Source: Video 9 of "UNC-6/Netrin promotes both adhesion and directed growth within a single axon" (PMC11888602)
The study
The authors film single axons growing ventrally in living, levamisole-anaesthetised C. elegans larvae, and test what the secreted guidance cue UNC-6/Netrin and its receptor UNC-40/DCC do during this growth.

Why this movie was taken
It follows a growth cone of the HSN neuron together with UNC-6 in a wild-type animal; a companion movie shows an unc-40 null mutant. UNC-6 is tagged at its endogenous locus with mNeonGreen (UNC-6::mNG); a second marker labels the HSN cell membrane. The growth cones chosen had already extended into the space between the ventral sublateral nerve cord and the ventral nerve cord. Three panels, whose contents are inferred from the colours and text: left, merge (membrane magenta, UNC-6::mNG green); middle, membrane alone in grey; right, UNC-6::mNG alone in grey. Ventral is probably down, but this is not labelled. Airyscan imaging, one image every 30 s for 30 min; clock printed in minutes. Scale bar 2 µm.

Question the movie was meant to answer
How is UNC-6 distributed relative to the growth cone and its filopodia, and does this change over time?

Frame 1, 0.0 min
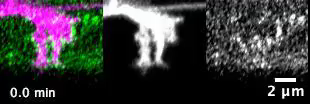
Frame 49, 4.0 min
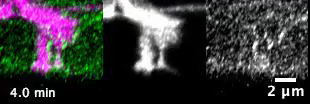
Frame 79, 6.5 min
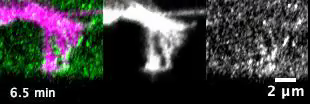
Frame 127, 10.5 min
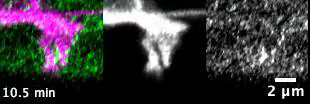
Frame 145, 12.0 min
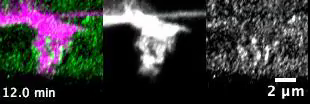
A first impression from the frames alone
UNC-6 enrichment is lopsided: strong on the far flank and second protrusion, weak on the opposite flank. Frames: the recurring streaks lie in the cleft, beside the second protrusion and up the far flank (12.5, 17, 18.5, 23.5, 28-30 min). The outer side of the thick first protrusion rarely shows a comparable line, although its bulge sometimes carries puncta (18-18.5 min). The far flank is also the side that sends filopodia along the axon's level and starts a third process. Knowledge: HSN axons later turn anteriorly after reaching the ventral cord. Inference: cue capture may already be polarised along the body axis, or one flank may simply meet more UNC-6. The stout first protrusion persists with little UNC-6 on its outer side, so local cue level may not set stability.

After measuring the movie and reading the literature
Guidance cue is brighter on one flank
In one filmed worm, the guidance cue netrin lines both sides of a growing nerve tip but is about 40% brighter on one side for half an hour, and local differences in the surrounding tissue do not clearly explain it.

Not tested, because the material does not allow it: whether the bias recurs in other wild-type animals, which side is anterior, and whether UNC-40 is enriched on the same flank. N is one growth cone.

What is seen. UNC-6 at the right edge of the HSN growth cone averages 147 grey levels against 103 at the left, and is higher in 60 of 61 images over 30 min. Individual streaks fade within minutes, but the side difference is present in every third of the movie.

The left flank is not bare, as the reader implied. It carries a narrow line at about twice its local tissue. Both lines nearly vanish when outline and UNC-6 image are taken 15 min apart, so both belong to the membrane. Nor is the second protrusion special as a whole: the two cleft faces are equal, 123 and 127, and the excess lies on its outer face, 157.

In the one unc-40 null movie, edges are dimmer than tissue on both sides, with right above left in 51% of 43 frames. This fits UNC-40-dependent binding, as the paper says. It does not show polarised binding.

Does brighter tissue on the right explain the bias? I first thought largely yes: dividing by tissue leaves from 0.08 (not distinct from zero) to 0.27 log2, depending on the band. A more direct test disagreed. Where tissue on the two sides is matched, the edge bias stays at 0.48-0.55 log2, for example in 47 of 56 frames. Edge bias hardly follows tissue bias. Against this, the few left-brighter rows show no bias, and the tissue map is only 0.20-0.42 reliable. I therefore leave ambient as possible but not shown.

Shape is another candidate. The bias remains where both edges are near vertical, but a crude count finds more thin processes on the right, 21 to 6, and depth is lost in a flat movie.

Two inferences by the reader fail or lack support. The first protrusion does have cue on its outer side, so its persistence says nothing about stability without cue. And edge UNC-6 did not predict later local advance.

The paper reports peripheral foci and circles some on lateral edges, but pools them and plots only the dorsoventral axis. The nearest result I opened is Kulkarni 2013, where UNC-40 moves from left to right along the HSN leading edge.

Verdict: a real, sustained brightness bias in one animal, cause unresolved; modest interest until repeated in oriented animals.

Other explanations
1. Right tissue simply richer in UNC-6. For: right tissue brighter on average; far-band and wide-window normalised bias not different from zero; with the wide band the last third is equal, 2.42 v 2.38; bias absent in the few left-brighter rows. Against: bias undiminished in matched rows; near-zero dependence of edge on ambient; near-band and additive residuals. Ambient map is noisy, so not excluded.
2. Geometry or optics: more membrane or filopodia on the right, or depth and tilt. For: more thin lateral bits on the right (21 v 6). Against: persists at near-vertical edges; membrane edge profiles similarly sharp. Depth untestable in this 2D movie.
3. Lateral polarity of receptor or capture. For: sustained 30 min, 60 of 61 frames, survives matching and edge-angle control. Against: one animal, no orientation, no receptor channel, not clear under every background.
4. Membrane bleed-through: rejected; UNC-6 dips inside the edge and the bright unc-40 process is not brighter than tissue.
5. Chance streaks: rejected by the time-shifted mask.
6. Reader's "cue level may not set stability": not supported; its premise (little UNC-6 outside the first protrusion) is wrong.

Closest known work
Nearest: PMC3863414 (Kulkarni 2013, passages opened). Same neuron; in wild type, strong UNC-40::GFP moves from the left side of the broad leading edge to the right within 1 h, and Wnt/PCP genes limit anterior/posterior UNC-40. Differs: receptor, not ligand; earlier stage. Left as new: a sustained side difference in the bound ligand, in one animal.
PMC11888602 (source, opened): same peripheral UNC-40-dependent UNC-6; flanks not compared.
PMC3398394 (passages opened): Frazzled captures Netrin in the fly, citing Hiramoto 2000; no flank bias.
PMC4046927, PMC4019552, PMC4198195 (abstracts only): Wnt, matrix and multiple cues bias netrin-dependent guidance; the abstracts do not describe ligand on flanks.

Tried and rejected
Rejected: bleed-through; chance streaks. Not supported after a test run on review: ambient tissue as a sufficient cause. The first matched-row test used noisy single-row ambient, so it was repeated with ambient smoothed over 11 frames and 9 rows; same answer, low reliability.
Against a real excess: far band and wide edge window give no clear normalised bias; threshold 150 near band only 0.08 [0.00,0.16]; left-brighter rows show none.
For it: added black level of 40 makes even the far band exclude zero, 0.15 [0.03,0.24].
Edge UNC-6 v later local edge movement: no positive link; right at 2 min is slightly negative, rho -0.076 against null from -0.062.
Individual streaks are short-lived: row autocorrelation at 0.5 min is 0.23 right and 0.12 left, near zero by 4 min.
Limits: the lateral-process count was not validated by eye; display scaling is unknown; figures were judged by eye.

